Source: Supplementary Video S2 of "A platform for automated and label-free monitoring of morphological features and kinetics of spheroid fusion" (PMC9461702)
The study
The authors grow spheroids of about 100 human periosteum-derived cells in chondrogenic medium (containing the ROCK inhibitor Y27632) for 1 to 21 days, reseed them in agarose microwells so that some wells hold a touching pair (a doublet), and measure fusion with automated software.

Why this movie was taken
It puts two doublets from the same cell pool (V) side by side, cultured for 1 day (top, green) or 21 days (bottom, blue). Centre: bright-field images, 4x objective; green and blue are the software's segmentation masks, not fluorescence. Left plots: doublet area, length and roundness. Right plots: normalized contact length (solid) with averaged spheroid width (dashed), averaged intersphere angle, and a histogram of rotation. Trace colours match the masks. Contact length, spheroid width and angle are tracked only until roundness reaches 0.8. Images every 5 min for about 29 h, starting about 1 h after seeding. Scale bars 100 µm.

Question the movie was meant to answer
How do the shape and contact of a spheroid pair change over time at each culture age?

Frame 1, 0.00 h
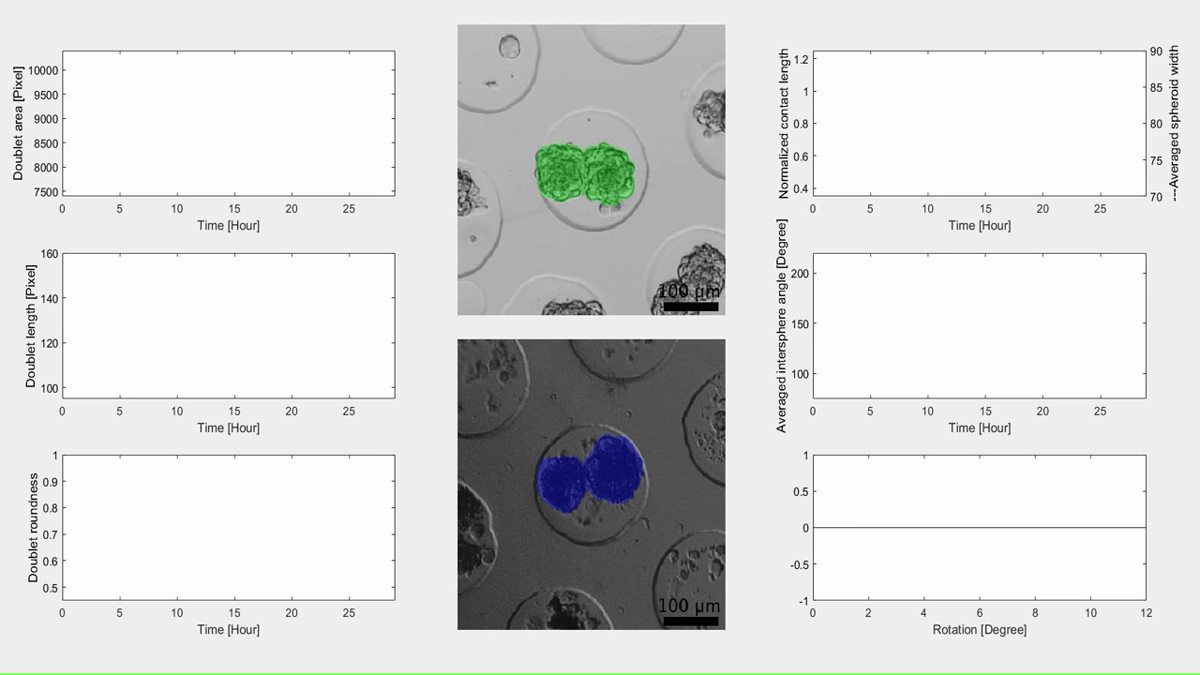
Each doublet is a pair of microtissues, each built from about 100 human periosteum-derived cells held together by cell-cell adhesion (cadherins in most such aggregates) and cortical actomyosin tension. Touching spheroids usually fuse somewhat like liquid drops: adhesion extends the contact, and tissue surface tension draws the pair toward one sphere, while resistance to cell rearrangement slows them and elasticity can stop them short; matrix-rich mesenchymal spheroids can fuse more slowly than their surface tension predicts (PMC7387529). The agarose offers cells little to grip, so they adhere mainly to one another. Periosteum-derived microtissues lay down matrix over two to three weeks of chondrogenic culture (PMC6974953), which probably stiffens the 21-day spheroids; the ROCK inhibitor should lower myosin contractility in both. The experiment asks how culture age shifts this balance.

About an hour after seeding, both pairs are in contact but neither has merged. The 1-day spheroids are loose clusters of similar size whose individual cells bulge from the surface, suggesting that they are not yet compacted; they already abut along a fairly broad front with shallow notches. The 21-day partners are smoother and denser but unequal, roughly 90 and 105–110 µm across, so they would round through a lopsided, pear-like shape. They meet at a narrow neck with deep clefts, and loose cells or debris lie in and near those clefts. No traces are plotted yet, so this is a starting shape, not a rate.

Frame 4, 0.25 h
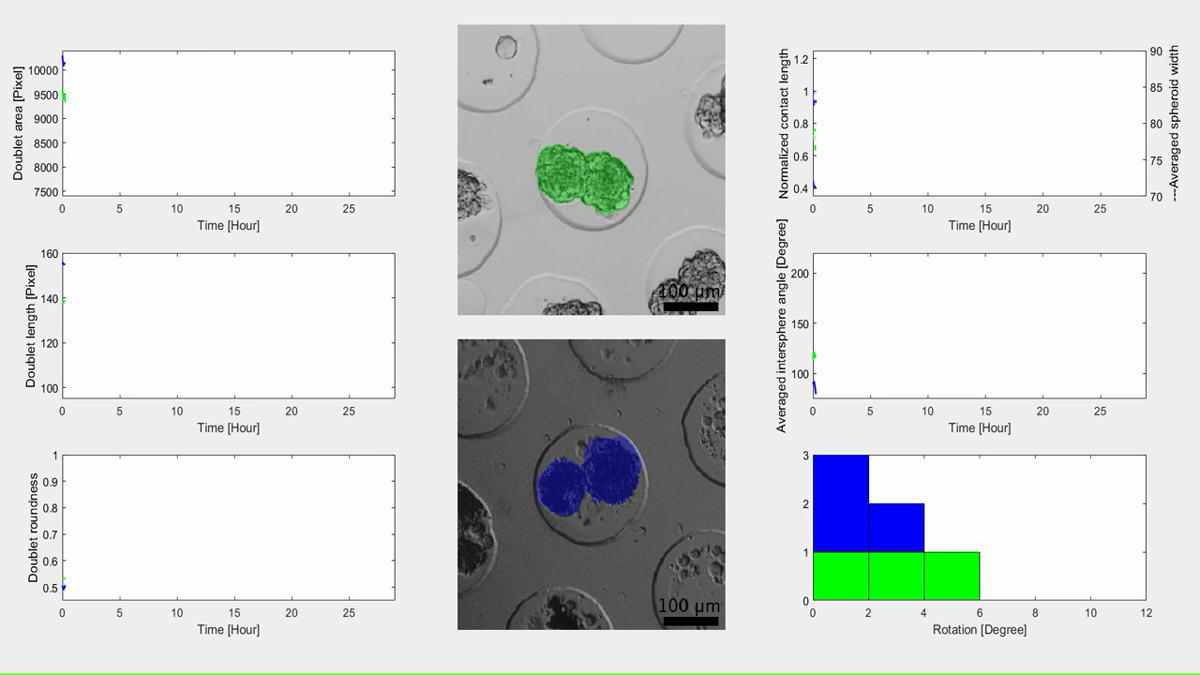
Neither pair has fused measurably in 15 minutes; mostly the doublets have shifted as whole bodies. The 1-day doublet pivots in its well, one partner swinging down as the other rises, with steps of up to 4–6° per 5 minutes; the 21-day pair turns more gently, mostly under 2° per step. Because agarose gives cells little grip, such turning may be passive settling after seeding or uneven tugging by surface cells, which this interval cannot separate. The loose cells beside one 1-day partner now lie within or against its outline, perhaps adhering to it.

The first traces quantify the starting difference. The 1-day spheroids share the wider contact (normalized length about 0.75 against 0.4) and shallower notches (about 118° against 90°), consistent with softer, less compacted tissue. The 21-day angle then slips to about 80°, opposite to fusion; slight rounding, settling or outline noise could explain this.

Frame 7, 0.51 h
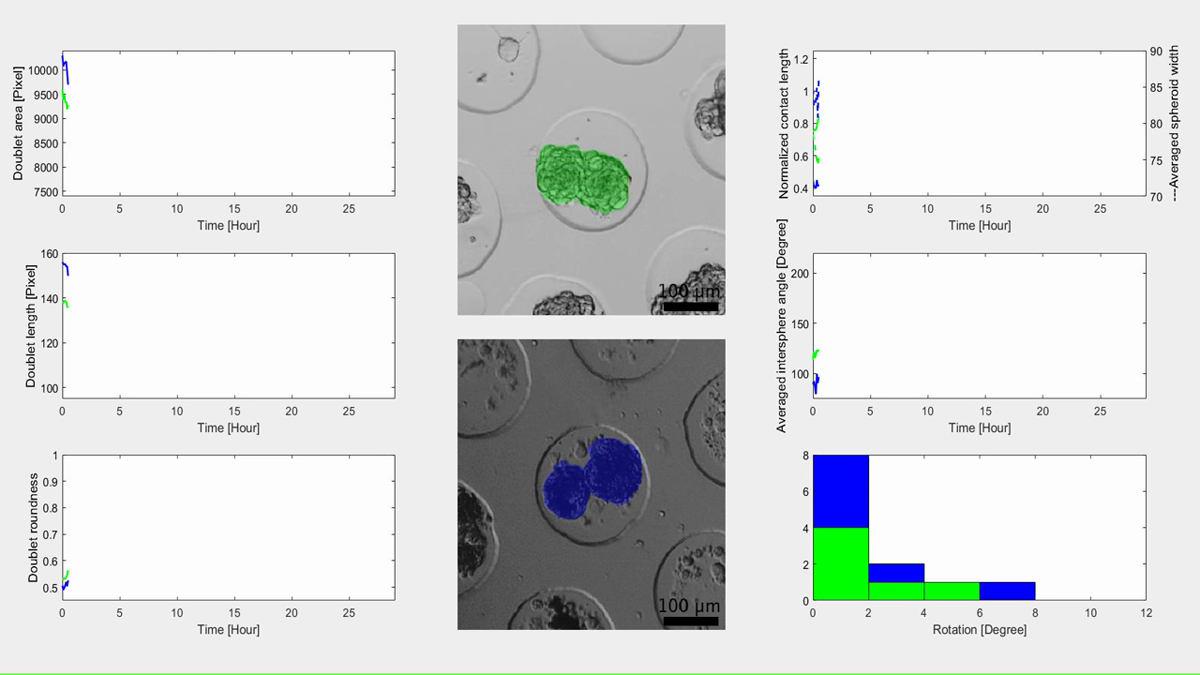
The 1-day spheroids have probably begun to draw together while tightening internally. Their doublet shortens slightly (about 139 to 136 pixels), loses 2-3% of its projected area and gains roundness (about 0.53 to 0.56), while the contact edges toward 0.8 and the notches open to about 123°. Loose surface cells pulling in against their neighbours would explain the smoother outline and smaller area, and spreading adhesion at the contact would fill the notches. All three new rotation steps are below 2°, so the earlier pivoting has quietened, perhaps because the pair has settled.

The 21-day pair shows no convincing fusion: its neck stays narrow, near 0.4, with deep clefts. Its sharp late drop in area and length mostly reflects the mask losing a sliver beside the well wall that was not tissue, and its single 6-8° turn may share that cause. The angle has returned to about 95°, so the earlier dip to 80° was probably outline noise.

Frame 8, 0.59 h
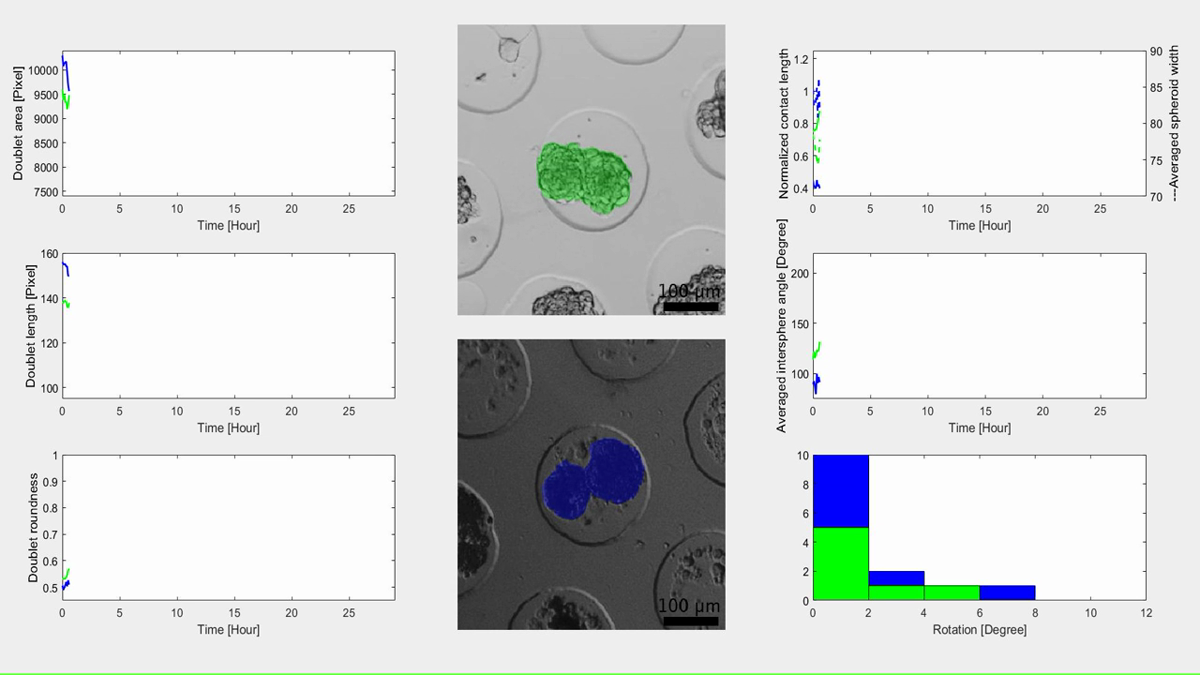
The 1-day spheroids probably keep filling in the cleft between them: in this single 5-minute step the intersphere angle opens from about 123° to roughly 130° and roundness edges up to about 0.57. Spreading adhesion between surface cells at the notch would do this, although one step is close to the outline noise of such a lumpy surface, where a single bulging cell can shift the measured angle.

The doublet's projected area rebounds to nearly 9,500 pixels and its length ticks up slightly, so the 2-3% area loss I read earlier as internal tightening was probably mostly fluctuation of the outline. The steadier rise in roundness and angle remains the better evidence for early fusion.

The 21-day pair holds its shape, with a narrow neck near 0.4 and deep clefts; its slightly smaller area does not come with a wider contact. Both pairs turn less than 2°, so they are lying quietly in their wells.

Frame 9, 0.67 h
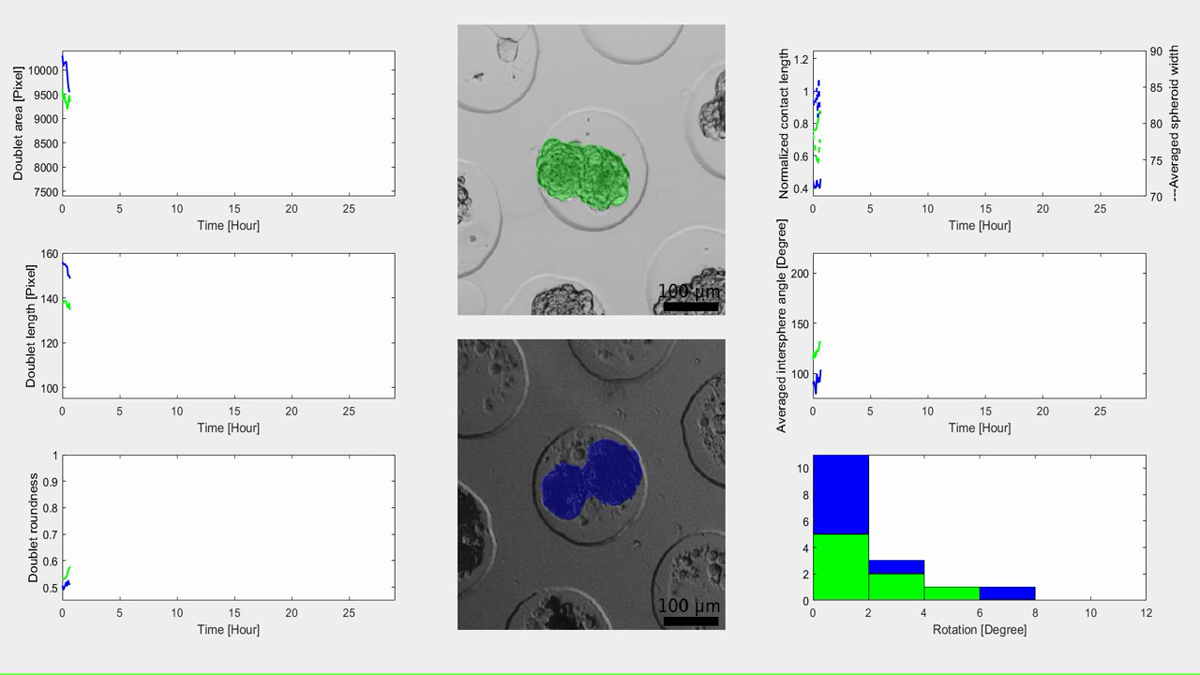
The 1-day doublet is probably still rounding slowly as cells near the cleft adhere across it, but this 5-minute step adds little. Roundness creeps to nearly 0.58 and length stays near 135 pixels, while the intersphere angle holds at about 130°. Because the last step's opening has not reversed, it looks less like a passing bulge in the outline. This pair also turns 2-4°, so it had not fully settled as I suggested; uneven cell tugging or passive movement on the non-adhesive agarose could do this.

The 21-day spheroids may be starting to widen their neck: the angle rises to about 104°, its highest so far, and normalized contact edges up to about 0.45. Yet this angle has already swung between about 80° and 100°, roundness stays near 0.5 and both clefts remain deep, so outline noise is as likely as adhesion spreading at the neck.

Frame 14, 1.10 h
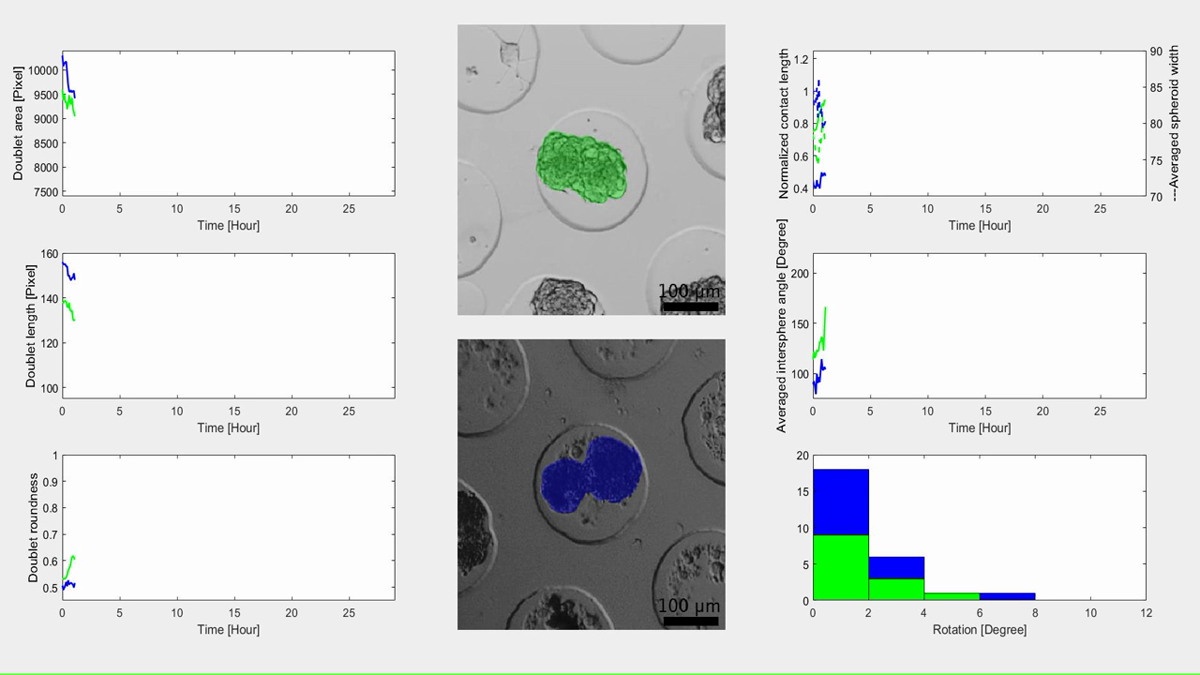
The 1-day spheroids are now fusing more convincingly: their doublet shortens from about 135 to 130 pixels, roundness climbs to about 0.61, and the boundary between the partners becomes hard to trace. Surface cells probably adhere across the cleft and fill it while the loose aggregates tighten. Projected area falls about 4%, to roughly 9,050 pixels and below its earlier low, so compaction, which I had set aside as fluctuation, is plausible again, though a change in height could also contribute. The intersphere angle dips to about 123° and then leaps to about 166° in two steps while roundness stays flat, so part of that leap is probably cells shifting beside shallow notches rather than sudden whole-tissue flow.

The 21-day spheroids keep deep clefts and roundness near 0.5. Their angle peaks near 114° but settles around 105°, with contact at 0.45-0.5, suggesting slight neck growth at most. Their cohesive tissue probably resists rearrangement more strongly.

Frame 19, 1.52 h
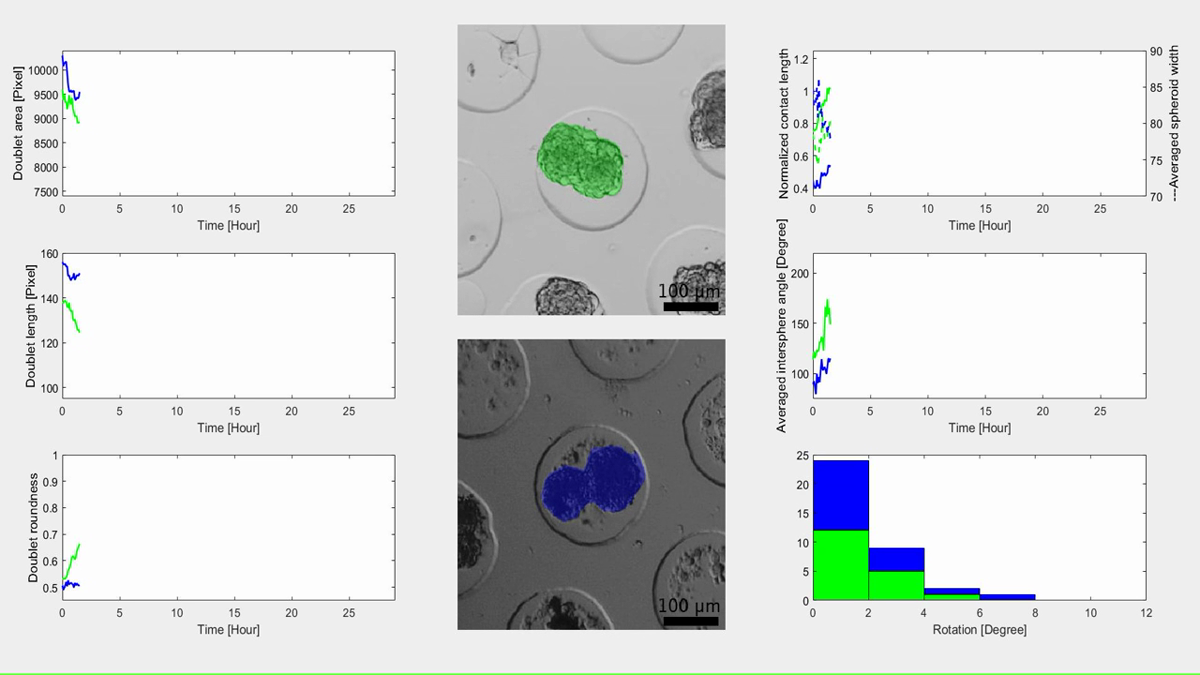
The 1-day spheroids are now moving from filling their cleft to rounding up as one body. Their normalized contact reaches about 1, so the junction is roughly as wide as the partners, yet roundness is only about 0.66. Length falls about 4%, from 130 to 125 pixels, while projected area falls only 1-2%; compaction alone would not give that mismatch, so tissue is probably also being redistributed sideways as adhesion and surface tension draw the pair together. The angle peaks near 174° and then falls back to about 150° while roundness keeps rising, which supports my earlier reading that part of its leap was local cell bulging.

The 21-day spheroids are probably widening their neck slowly: contact rises to about 0.54 and the angle returns to about 114°. Their length stays near 150 pixels and roundness near 0.5, so adhesion is spreading at the junction without yet drawing the two bodies together. Stiffer, matrix-rich tissue could explain this, though slightly narrower measured spheroids also raise the normalized contact.

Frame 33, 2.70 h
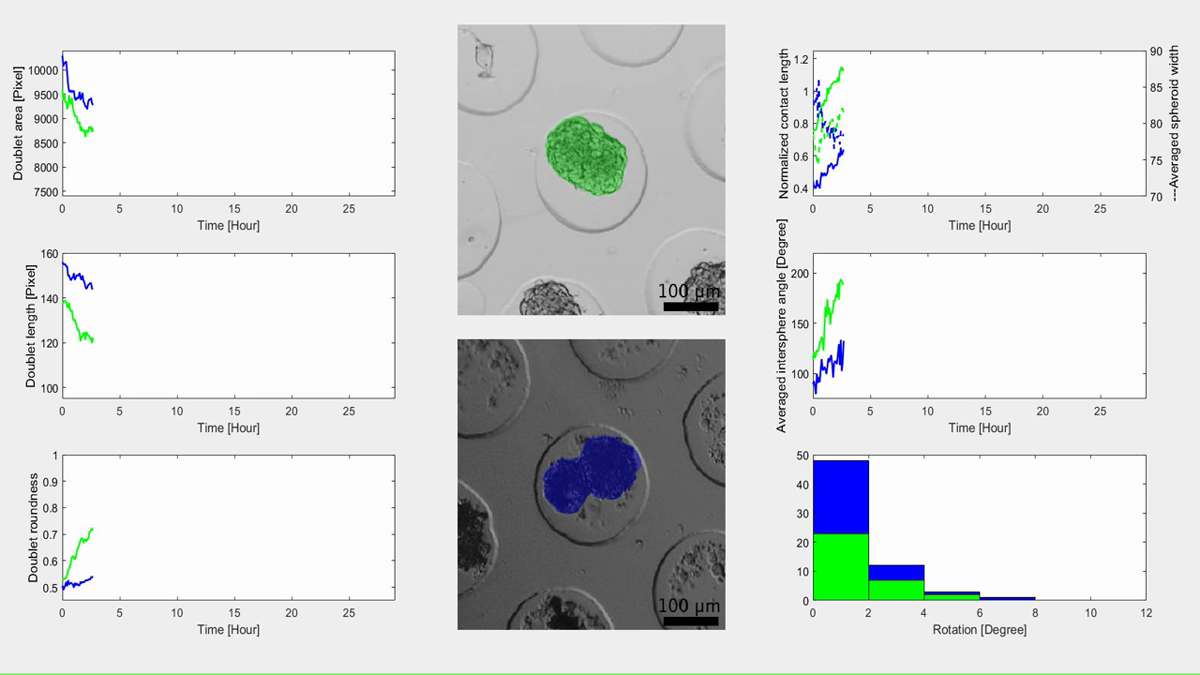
The 1-day spheroids have erased their cleft and now behave as one elongated tissue that is rounding up. Their intersphere angle passes 180° to about 193°, so the former notch is flat or slightly bulging, and contact reaches about 1.14, wider than the partners themselves. Measured width rises by a few pixels while length falls from 125 to about 121, supporting sideways redistribution of tissue, probably by cells rearranging under surface tension. Shrinkage and shortening stall after about 2.1 h, yet roundness, after a brief pause near 0.68, reaches 0.72. Shape change is therefore continuing without further loss of projected area, and compaction alone would not explain it.

The 21-day spheroids have begun to draw together, not just widen their neck as I noted at 1.52 h: length falls from 150 to about 144 pixels, contact grows to about 0.64 and roundness edges up to 0.54. Width stays nearly steady, so the wider contact is mostly real neck growth. Their clefts remain clear, with the angle fluctuating up to about 130°, consistent with slower, stiffer tissue.

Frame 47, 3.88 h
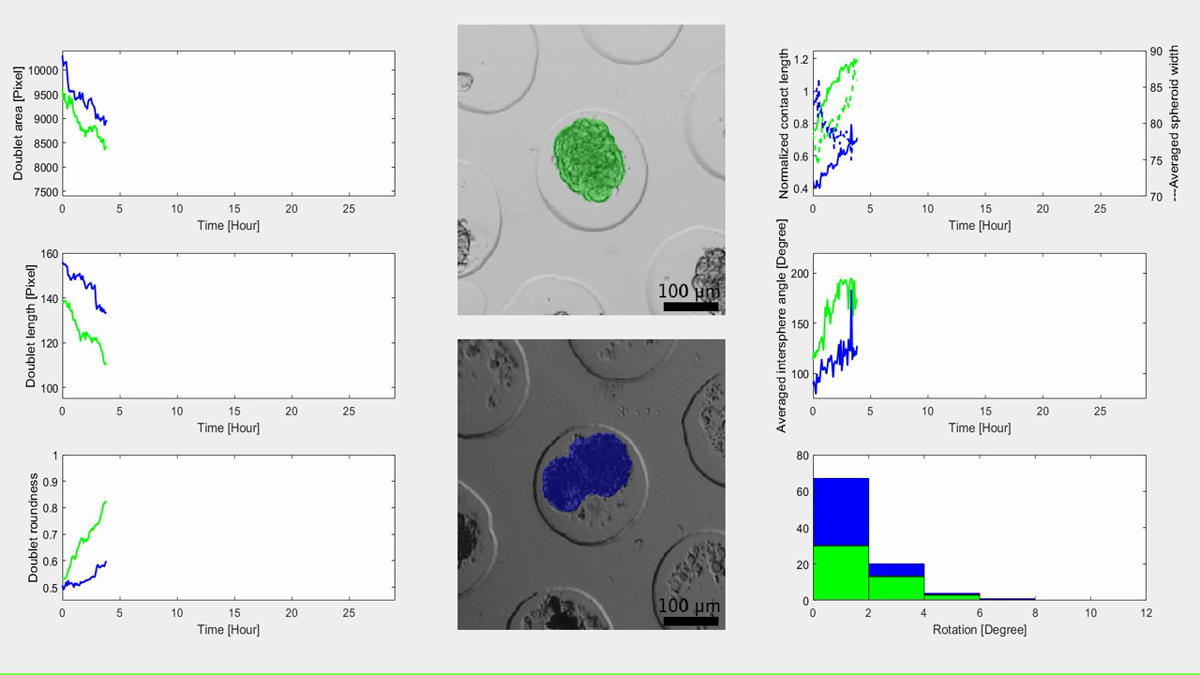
The 1-day tissue rounds up in a late burst, and the original partners can no longer be told apart. Its length holds near 120 pixels until about 3.3 h, then falls to about 110 while projected area drops only about 3–4%. Roundness climbs from 0.72 to 0.82, and measured width keeps rising, so cells are probably rearranging sideways under surface tension, with some compaction resuming. The intersphere angle falls back from about 193° to roughly 170° as rounding continues, so without a real cleft it probably follows surface bumps. Passing 0.8 roundness ends contact, width and angle tracking, not necessarily tissue remodelling.

The 21-day spheroids keep widening their neck, with contact reaching about 0.7, but both bodies and a clear cleft persist. Their sharp shortening near 3 h partly reflects the mask losing a pointed corner beside the well wall, so the fall to 133 pixels overstates the drawing together. The brief angle spike above 180° is an outline error, since it returns to about 125° at once.

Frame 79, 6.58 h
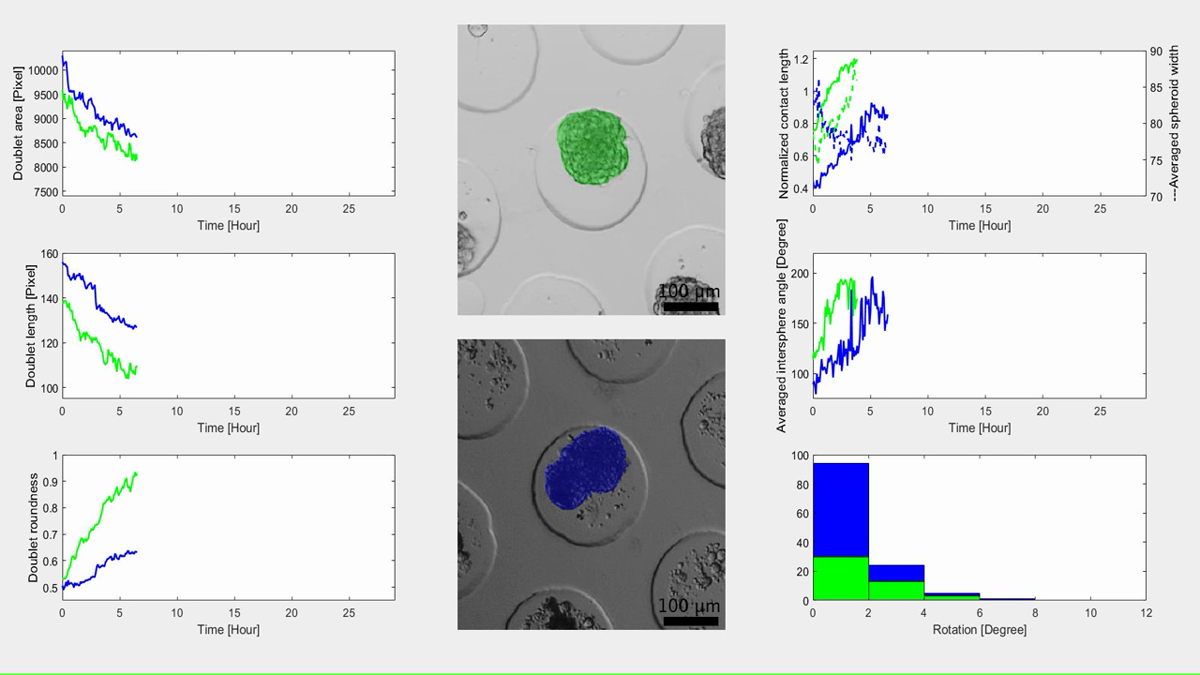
The 1-day spheroids now form a single, nearly round tissue. Roundness rises from 0.82 to about 0.93 while projected area falls only about 3–4%, so cells are probably still rearranging under surface tension, with modest compaction. Length drops by about 5%, then returns without any loss of roundness. With no clear long axis left, shifting surface cells, which still give a slightly squared outline, can sway that measure.

The 21-day spheroids are filling their junction faster than they are rounding up, but more gradually than the contact trace suggests. Its rise from 0.7 to about 0.9 near 5 h begins as the view of this well is refocused at about 4.2 h, and loose cells or debris lying in one cleft come to count as part of the outline. The dense tissue alone shows a smoother widening, its neck growing from about 0.74 to 0.83 of the mean partner width, while length falls about 5% and roundness slows near 0.63. The flank with the loose material looks nearly flat but the opposite cleft persists, so the averaged angle, swinging from about 195° down to 130–160°, hides uneven closure. Adhesion can probably close the neck locally while stiffer, matrix-rich tissue resists bulk rearrangement, though the movie does not measure stiffness.

